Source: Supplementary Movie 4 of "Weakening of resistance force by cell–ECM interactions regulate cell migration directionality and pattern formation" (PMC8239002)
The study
The authors culture normal human bronchial epithelial (NHBE) cells in groups of defined starting shape and film them, to ask how the surrounding extracellular matrix affects collective cell migration and pattern formation. The shape is set by seeding cells through a hole in a thin PDMS membrane, which is removed about 4 h later, once the cells have attached to the dish. In other cultures the cells are then covered with Matrigel, a matrix gel.

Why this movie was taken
It is the control without a Matrigel cover, for comparison with covered cultures. NHBE cells were seeded as one circular patch on a dish. It is a single-panel, phase-contrast time-lapse with no fluorescent marker. The paper's live imaging was generally taken every 5 min. The printed clock runs from 0:00 to 42:25, read here as hours:minutes (the unit is not printed). Scale bar 100 µm.

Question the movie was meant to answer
How do the cells and the outline of a circular patch behave over time when no gel covers them?

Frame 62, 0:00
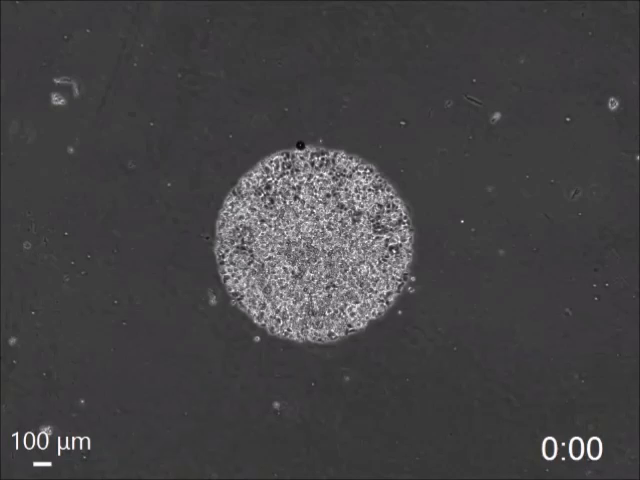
The system is a colony of normal human bronchial epithelial cells, basal-like progenitors when grown on plastic, which grip the dish through integrin adhesions and their neighbours through cadherin junctions. In other epithelial sheets, removing a confining barrier lets edge cells extend Rac- and Arp2/3-driven lamellipodia and pull on the substrate. Junctions pass that tension inward, so cells behind follow, while contact inhibition and crowding bias movement toward free space. The movie asks what this machinery does to a circular outline when no Matrigel covers the cells and their only support is the dish and whatever matrix they secrete.

At the start, the colony still holds the shape of the membrane hole: a nearly perfect disc about 1.1 mm across, with a smooth rim and bare dish around it. The cells are attached but very crowded. Small, phase-bright, rounded profiles fill the interior so tightly that single borders are hard to follow, which suggests they have spread little and may be piled up in places. Darker, probably flatter cells are easier to pick out near the rim. No broad lamellipodia or leader cells project outward at this resolution, so the edge is free but expansion has not visibly begun.

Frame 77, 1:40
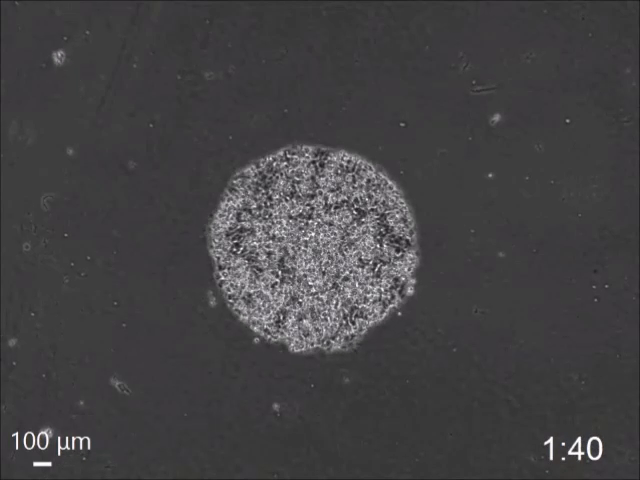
The colony has begun to spread, and its edge cells are probably crawling onto the bare dish with traction from short lamellipodia too fine to resolve here. Its diameter grows from about 1.1 to nearly 1.2 mm, roughly 12% more area. The advance is slight in the first half hour and clearer afterwards, consistent with cells needing time to build adhesions and polarise outward. It is also uneven: the lower margin gains about 60 µm and the sides about 30 µm, while the top barely moves. The smooth rim becomes scalloped, most clearly along the lower margin, so neighbouring edge groups are advancing at different rates, still joined to the sheet and without long leader fingers.

Inside, the darker patches near the flanks widen and reach inward, and some cells there now look elongated, suggesting that packed cells are flattening and rearranging as room opens. The centre stays dense. Over so short a time, division probably contributes little; spreading and migration, helped by crowding pressure, explain the growth better.

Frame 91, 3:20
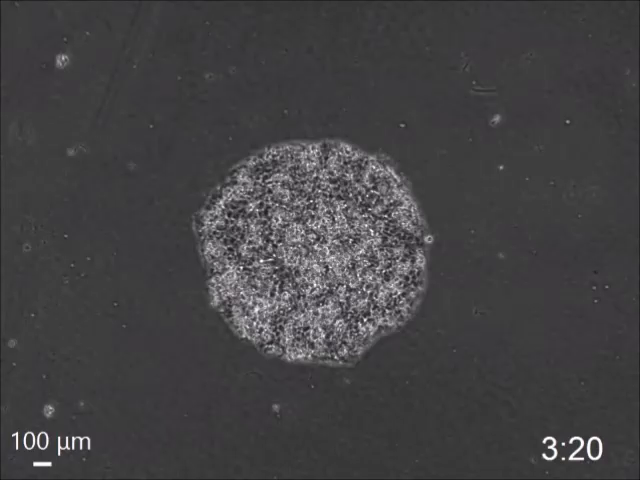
The colony is now expanding about twice as fast: its mean radius grows by roughly 50-55 µm, a little over 30 µm/h, and its diameter reaches about 1.3 mm, with no obvious pause. A thin, flat fringe now borders much of the rim, supporting lamellipodial crawling by the edge cells. The left, right and lower margins each advance about 60-75 µm on average, more at the corners, while even the lagging top gains about 30 µm. Faster groups draw out blunt corners on the left and lower margins, and a notch deepens at the lower right where the front lags. Local differences in traction or adhesion probably amplify the unevenness, while junctions keep the front continuous.

Inside, darker cells with clearer outlines spread well beyond the flanks and begin to break up the dense centre, so thinning and rearrangement probably supply much of the new area. The ragged object that reaches the lower-left rim drifts in at over 10 µm/min, too fast for a crawling epithelial cell, so it is not a leader cell.

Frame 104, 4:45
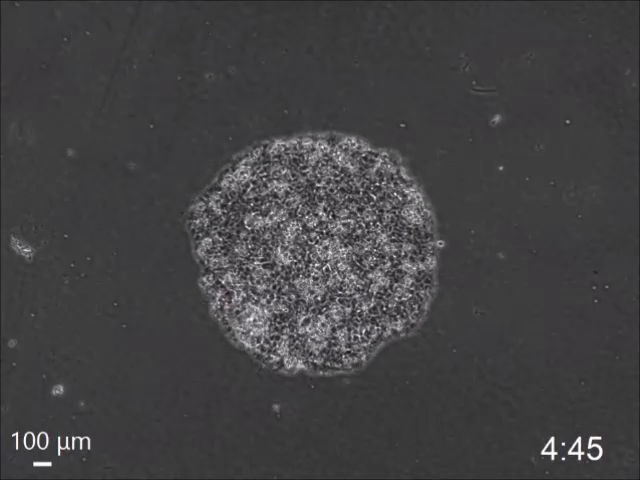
The colony keeps expanding as one cohesive sheet, and outward movement is now shared around most of the rim. The four sides each advance about 40-60 µm, so the diameter reaches roughly 1.4 mm and the area grows by about 15%. The mean rate, near 35 µm/h, is similar to or slightly above the last interval, so the edge is holding its speed or still gaining. The top no longer lags clearly, so its edge cells had probably just been slower to build adhesions and polarise.

The lower-right notch persists and widens into a bay as the sharp corner beside it blunts, although it does not become shallower. Junctional tension, perhaps with actomyosin along the concave edge, could round off the corner, though faster local crawling would look similar. The blunt corner on the left margin remains, and no leader fingers form. A small rounded body at the right rim moves outward with the edge, probably pushed or carried by it.

Inside, flatter, better-outlined cells now divide the dense material into islands even at the centre, supporting continued thinning. The lower-left cluster stays crowded.

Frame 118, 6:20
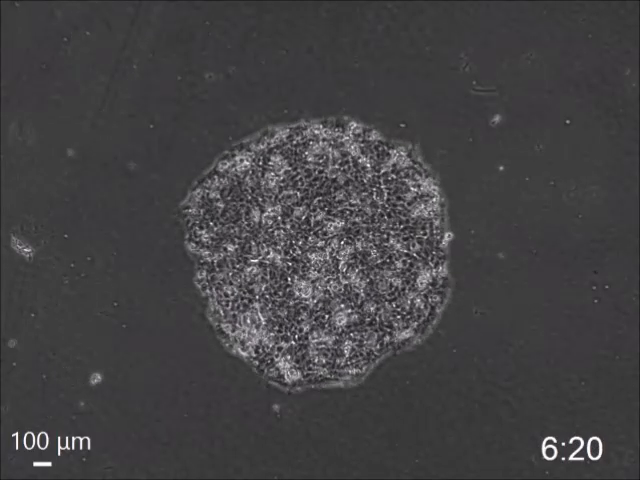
The colony is still gaining speed while moving as one continuous sheet. Its diameter grows from about 1.4 to just over 1.5 mm, roughly 20% more area, and the rim averages about 40 µm/h without a pause. In MDCK patches of similar size the edge also speeds up over the first hours after release (PMC7498264), as cells polarise outward.

The leading sectors have changed: the top, once the laggard, now advances almost 80 µm, about as far as the bottom, and the right nearly keeps up. The left and lower-left flanks advance least, about 30 µm, although the lower left borders the most crowded cells. Crowding alone therefore does not set edge speed; local adhesion and lamellipodial traction probably matter more.

The lower-right bay keeps about the same depth because its floor advances with its sides, and flat edge cells form a clear fringe there. No long leader-cell fingers appear.

Inside, flatter cells with clearer borders now occupy more of the sheet, leaving smaller dense islands. Even the lower-left cluster begins to loosen, consistent with packed cells still supplying area by spreading. A few phase-bright round profiles could be dividing or poorly attached cells; phase contrast cannot separate these.

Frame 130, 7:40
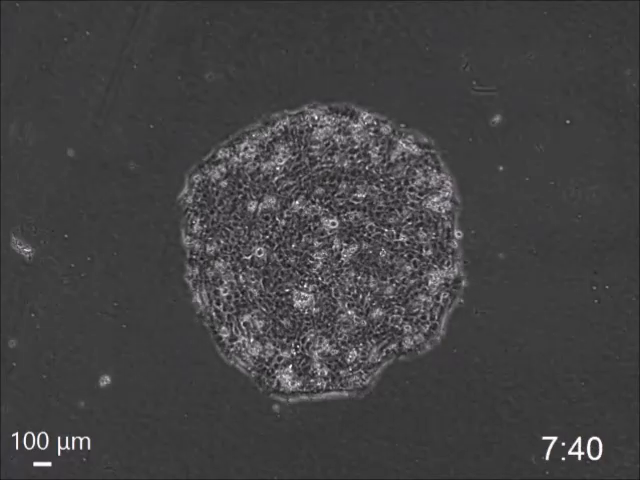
The colony keeps spreading as one continuous sheet, with no obvious pause. Its top, bottom and right margins each advance about 70-75 µm, close to 55 µm/h, while the left side gains only about 25-40 µm. Overall it widens to about 1.6 mm and its area grows by roughly 15%. At the bottom, edge cells hold a nearly straight, thin front over 400 µm wide, suggesting that neighbours extend lamellipodia together rather than behind a single leader.

The lower-right bay deepens, to about 65 µm, because its floor advances only about 40 µm while the fronts beside it go further. Its edge cells are therefore crawling outward but more slowly than their neighbours, and nothing yet suggests effective purse-string closure there.

The centre is now mostly flatter, outlined cells, with the remaining dense clusters mainly in an outer band. The central tissue stretches by more than a quarter in area, faster than the colony as a whole, so packed central cells are probably spreading out first. Two rounded cells become distinct near the centre and persist for over half an hour without visibly dividing; they could be mitotic or loosely attached on top.

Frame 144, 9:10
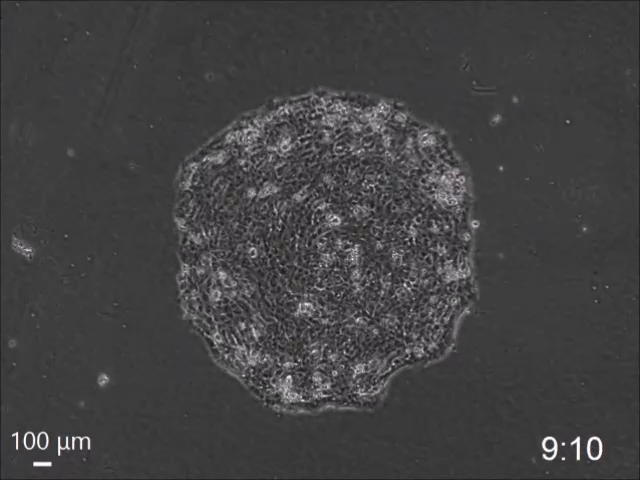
The whole sheet, not only its rim, is now moving outward. The top and right margins advance about 80-90 µm, the bottom about 60 µm and the left again least, adding roughly 15% area. Recognisable clusters midway between centre and rim move away from the centre upward, downward and to the right, many by 50-70 µm, nearly keeping pace with the edge. Much of the stretching is therefore probably in the central half, where crowded cells had room to flatten, while dense clusters ride along in the outer band.

Many inner cells become elongated and align in curved arcs around the centre, clearest on its left. Circumferential stretching could produce this; so could shear from early swirling, but no net rotation is clear yet.

The bottom front loses its straight edge and becomes scalloped, so its cells no longer advance evenly; the lower-right notch persists. The two central rounded cells remain without visible division for the full 90 minutes, making simple mitotic rounding less likely.

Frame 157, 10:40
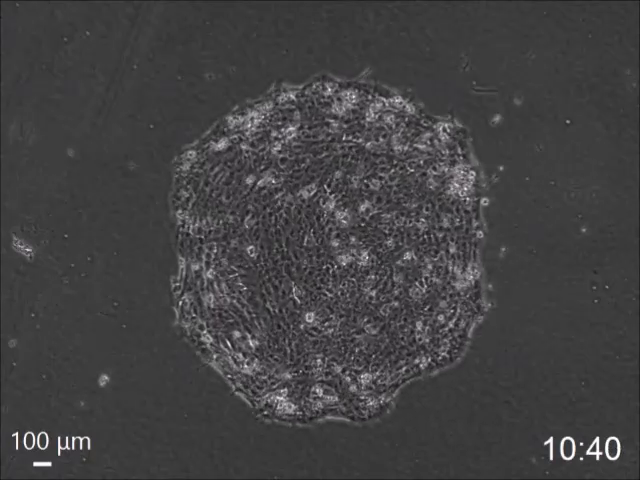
The colony keeps its outward flow without a pause and hardly turns as a whole. Top and bottom again advance about 70-75 µm, the right about 55-65 µm and the left only about 20-30 µm, adding roughly 14% area and making the patch slightly taller than wide. Dense clusters at upper right, right and bottom ride outward with their nearest edge. A round cell left of centre stays put, while another near the centre is carried about 60 µm rightward and one below it about 50 µm downward. The flow therefore diverges from a still point left of centre, nearer the slow flank. A slight clockwise drift, well under one degree per hour, is too small to call swirling.

Flatter, better-outlined cells now fill most of the interior. Their alignment around the centre is clearer: cells left of centre and along the lower-left flank lie roughly parallel to the nearby rim. Circumferential stretch therefore looks likelier than rotational shear, though local streaming above and left of centre could contribute.

The lower-right notch opens into a shallow bay again as its floor now advances faster than much of the rim; crawling or edge tension could explain this. The top edge becomes more jagged, with a small thin spike, probably uneven protrusion, but no multicellular finger forms.

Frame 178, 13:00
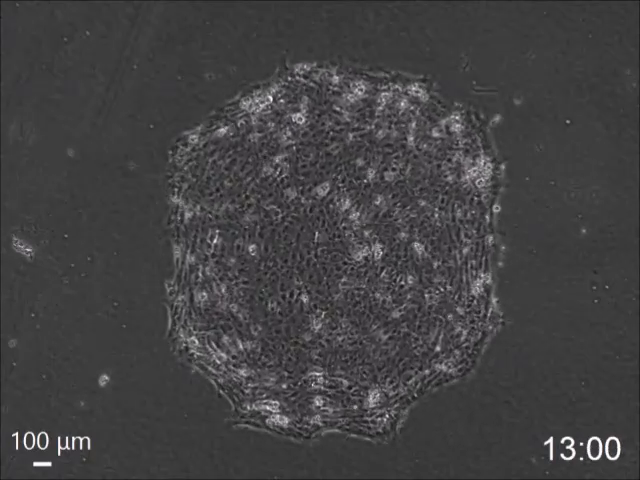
The sheet keeps expanding but slows. Over this longer interval the right and bottom advance about 90 µm, the top about 60 µm and the left only about 30 µm, averaging near 30 µm/h and adding roughly 15% area. Edge traction may be weakening or the reserve of crowded cells running down.

The rim becomes more polygonal, with fairly straight or inward-curved fronts between corners, sharpest at both ends of the bottom. Cells behind the flanks and bottom elongate parallel to the rim, forming a clearer outer band. Better-anchored corners pulling on tense edge segments, perhaps with actomyosin cables, would explain both, although crawling differences also shape the outline. Left of centre, by contrast, the earlier alignment fades into a more even mosaic, so circumferential order is now mainly peripheral.

Inner cells above and below centre both drift rightward, towards the faster flank, arguing against rotation. One persistent round cell loses its phase-bright outline without a visible daughter pair, so it probably flattened or detached.

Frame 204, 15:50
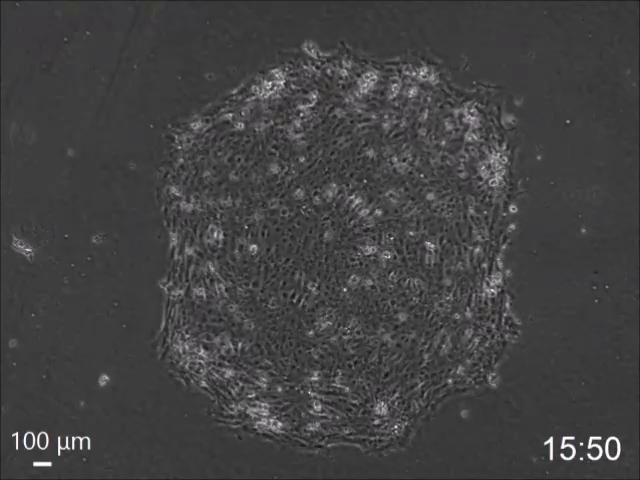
The sheet keeps spreading at a reduced pace, so the slowdown looks sustained: its sides advance about 50-100 µm in nearly three hours, averaging near 25 µm/h and adding roughly 15% area. The top and right now lead, the bottom slows, and the upper-right shoulder moves out into a blunt corner. Dense clusters there still ride outward while a persistent round cell left of centre barely moves, so the flow remains mainly radial, without net rotation.

The sharp corners at the bottom blunt into a rounder front, suggesting that corner anchorage is temporary and that crawling or edge tension evens it out. The lower-right bay persists, and small, short-lived points on the right and top edges do not grow into long fingers.

Inside, elongated cells become clearer in local groups, including a fan near the centre and cells radiating around the dense right-hand cluster. Such clusters probably strain their neighbours or shed spreading cells, so alignment is not only peripheral, as I suggested earlier.

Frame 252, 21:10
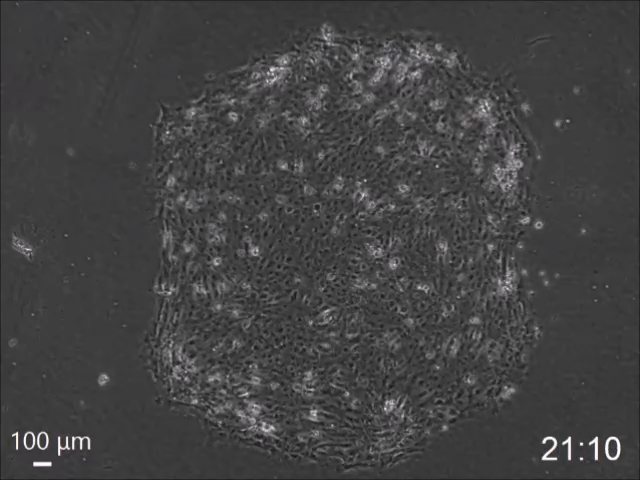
The sheet is still spreading outward but clearly slowing. Over more than five hours the bottom and right advance about 100-120 µm, the top about 80-90 µm and the left about 40 µm, averaging near 16 µm/h and adding a little under 20% area. The central tissue now stretches by well under 10%, so the crowded reserve there looks largely spent, though weaker edge traction could add to the slowing. Over this longer span division could now contribute, but it is not resolved.

The source of new area has shifted at the bottom: dense clusters there stay almost still while the edge moves away, so cells between them and the rim are spreading or streaming past. Cells radiate clearly around one such cluster. On the right, the large cluster still rides outward with its edge, and tissue near the centre turns by only a degree or so. Small rounded bodies appear just outside the right rim, perhaps cells or fragments shed from the sheet.

Edge cells on the right flank push out a pointed spur about 70 µm long around 17-18 h, and it is gone within an hour, so a local leader does not last. The long-lasting lower-right bay first persists and then largely straightens, giving the colony a roughly hexagonal outline. The left flank stays straight, with cells parallel to it and a small pointed corner above, consistent with edge tension held by better-anchored corners. Faster crawling within the bay could also have closed it.

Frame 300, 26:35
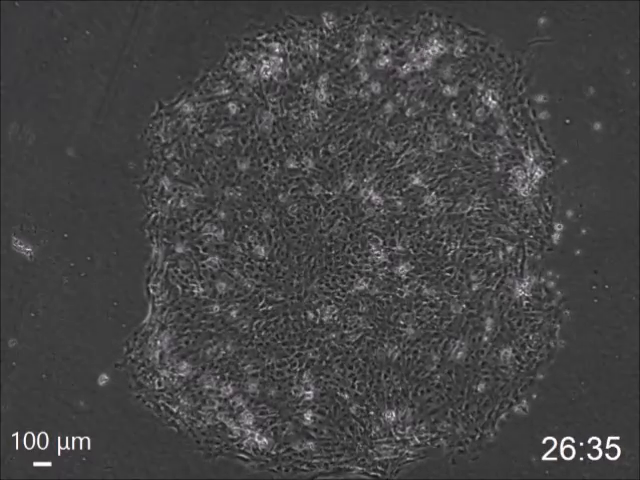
The sheet is still advancing and has stopped slowing: the right and top move out about 100-140 µm while the upper left gains only about 50 µm, averaging very roughly 20 µm/h and adding at least 15% area (the bottom edge now nearly reaches the limit of view). A continuing supply of area from spreading, or now also from division, could sustain this, but divisions are not resolved.

Leader-like behaviour appears at the lower-left corner. From about 22 h a few slender cells crawl out as a pointed spur that leads its neighbours by roughly 100-150 µm near 24 h. Cells below then fill in beside it, so by 26 h the spur is absorbed into a blunt bulge instead of growing into a finger. The edge between this spur and the tissue above bows inward and becomes a smooth, bright-rimmed arc, with cells in a thin band parallel to it, while the small upper corner barely moves. An arc forming as its lower end is pulled outward strengthens the case for tension between advancing or anchored points, probably actomyosin-based, although slow crawling there would also leave a bay.

The right-hand clusters move outward about 100 µm, against about 30-50 µm for landmarks right of centre, so tissue between them stretches. Cells there change from a mosaic to elongated, wavy streams pointing broadly toward the right margin, consistent with outward pulling and collective streaming.

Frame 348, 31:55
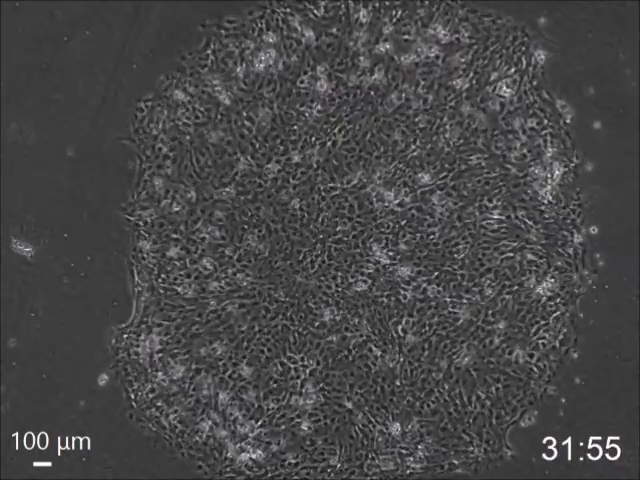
The colony keeps expanding without a pause and at about the same pace, as the right margin advances about 140 µm on average (near 25 µm/h) and the left about 90 µm. Its width rises by roughly 9% to about 2.5 mm; top and bottom now leave the view, so total area cannot be measured. This supports the earlier sign that slowing had ended. Further cell spreading, increasingly helped by division, could supply the area, but divisions remain unresolved.

The flow is strongly graded: right-hand clusters ride outward about 130 µm while landmarks right of centre move only about 25-60 µm. Cells between them lie in streams pointing at the right margin, and lower-right cells now also align outward, as expected if tissue is pulled toward its edges.

The left bay's smooth concave edge advances about 85 µm yet keeps its shape, and its upper corner, earlier almost fixed, also moves out. Corner anchorage is therefore temporary. A new smooth bay forms at the lower right as neighbouring cells advance; edge tension or a local crawling defect could explain both.

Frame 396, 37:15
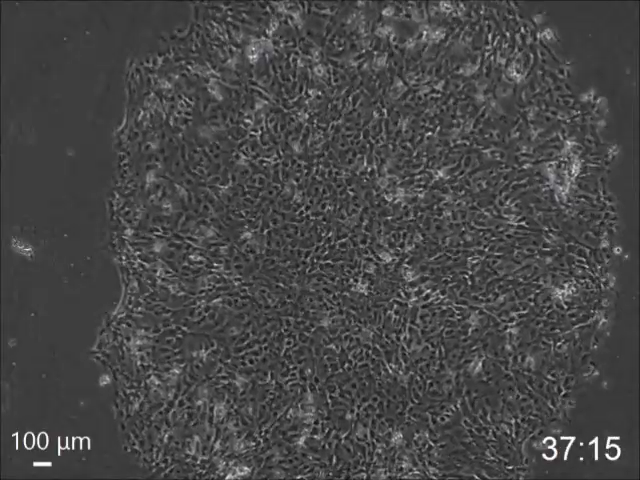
The colony is still spreading as one joined sheet, with no sign of a plateau: the right margin advances about 160 µm (near 30 µm/h), slightly faster than in the last interval, and the left about 80-100 µm, so width grows another 9% or so to roughly 2.7 mm. More than a day after release, edge traction therefore remains effective. Tissue near the centre is stretching again, by about 20% in area, so the area probably comes from the middle of the sheet as well as its edges. Flattening plus division could supply it, but divisions are still not resolved.

The right-hand clusters ride outward about 115 µm, while some landmarks near centre barely move. The clusters now lag their edge more than before, so cells between cluster and rim are also stretching or streaming past. Several dense clusters, including those near centre, fade, consistent with packed cells flattening, although a focus change could contribute.

The lower-left bay is carried outward yet stays smooth and concave, and a second smooth arc forms on the upper-left flank above a blunt corner. Such recurring arcs suit tension between advancing corners, though slower crawling could also leave them.

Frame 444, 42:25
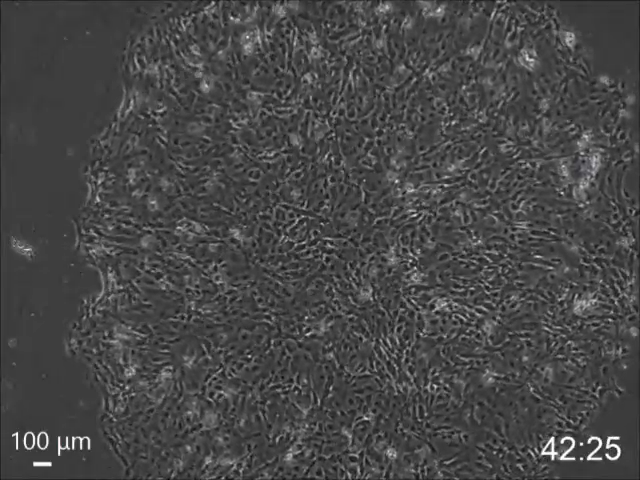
The colony is still spreading as one joined sheet when the movie ends, with no plateau and no sign of breaking into branches. The middle of the left flank advances about 180 µm (roughly 35 µm/h), faster than last interval, and the right rim leaves the view, so the patch is now at least 3 mm wide, nearly three times its starting width. Central tissue has grown about 1.6-fold in area since 26:35, yet the spacing of its cells has hardly changed. Cells must therefore have been added there, probably by division, though cells leaving the piled clusters could contribute; single divisions remain unresolved.

Right-hand clusters ride outward about 120 µm while central landmarks barely move. Cells line up toward the margin behind the fast left bulge as well as on the right, and a parallel fan sharpens right of and below centre, consistent with outward pulling and collective streaming.

The upper-left arc almost stalls while the flank below bulges past it, so its step becomes a long slanting edge, still smooth and slightly concave. The lower-right margin moves out strongly, rounding the outline. The lower-left bay narrows but stays smooth and concave, suggesting edge tension. Uncovered cells thus keep a continuous, uneven front, without long fingers or a tissue-wide swirl.

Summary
Bronchial epithelial cells released from confinement spread as a joined sheet: edge cells probably crawl with short lamellipodia, junctions couple them to their followers, and crowded inner cells flatten to supply area. At 0:00 the colony is a packed disc about 1.1 mm wide. By 1:40 its rim is advancing unevenly, and by 6:20 it is about 1.5 mm across with a thin fringe and an interior breaking into flatter cells. Edge speed climbs steadily to about 45 µm/h around 7-10 h, while the centre stretches faster than the colony as a whole. By 9:10-10:40 the whole sheet flows outward, dense clusters ride with the rim and inner cells align in arcs. Advance slows from about 11 h to roughly 16 µm/h over 15:50-21:10, while the centre almost stops stretching and the outline becomes polygonal. It then recovers partly: the right flank reaches about 30 µm/h, but the left stays near 15 µm/h until a late surge after 37:15. Elongated cells form streams, many pointing toward the margins. At 42:25 the colony is at least 3 mm wide, and the part still in view covers over seven times the starting area. Division probably contributes late, because central cell spacing holds while that tissue expands, but single divisions are unresolved.

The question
Without a gel cover, the cells spread outward in all directions as a continuous sheet that thins early, and the outline enlarges without branching. The smooth circle (0:00) becomes scalloped (1:40, 10:40), then blunt-cornered with straight or concave stretches (21:10, 26:35), and ends as an uneven but continuous front (42:25). Corners and bays come and go. Leader-like cells make short spurs on the right (17-18 h) and at the lower left (22-26 h), but these retract or are absorbed into the sheet. The inner tissue turns clockwise by less than 10 degrees in all, far too little to call swirling. The movie answers this clearly for one colony up to about 26 h, and partly later, because margins leave the view. In the study's companion movie of a covered circular patch, the outline enlarges little over the first two days and broad multicellular projections grow out, so steady enlargement with a continuous front is what stands out here. One colony of each cannot show how much colonies vary.

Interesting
1. Smooth concave arcs edged by parallel cells recur, best at the lower left from 26:35 to 42:25, where the arc formed beside an advancing spur. They could be actomyosin cables under tension between advancing corners; slower crawling is an alternative. Confidence is moderate. Image F-actin and phospho-myosin, then cut the arc by laser: a cable should recoil.

2. Expansion speeds up, slows, then partly recovers after about 21 h. In MDCK patches too, the edge speeds up over the first 8 h, overshoots, then settles near 30 µm/h (PMC7498264). Here the early phase might spend the crowded reserve, and the later one depend on added cells: from 26:35 the central tissue grows about 1.6-fold in area with little change in cell spacing. The early rise and slowdown are fairly certain, the recovery is modest and uneven between flanks, and division as its cause is likely but unproven, since piled clusters could also feed cells in. Track nuclei in a wider field with and without a division blocker, and stain deposited laminin and fibronectin.

3. Dense clusters ride outward while landmarks nearer the centre move much less, and cells between them form streams. This suggests cells align with stretch, though streaming itself could align them. Confidence is good for the pattern, low for the cause. Combine velocity mapping with traction-force microscopy, and weaken cadherin junctions.

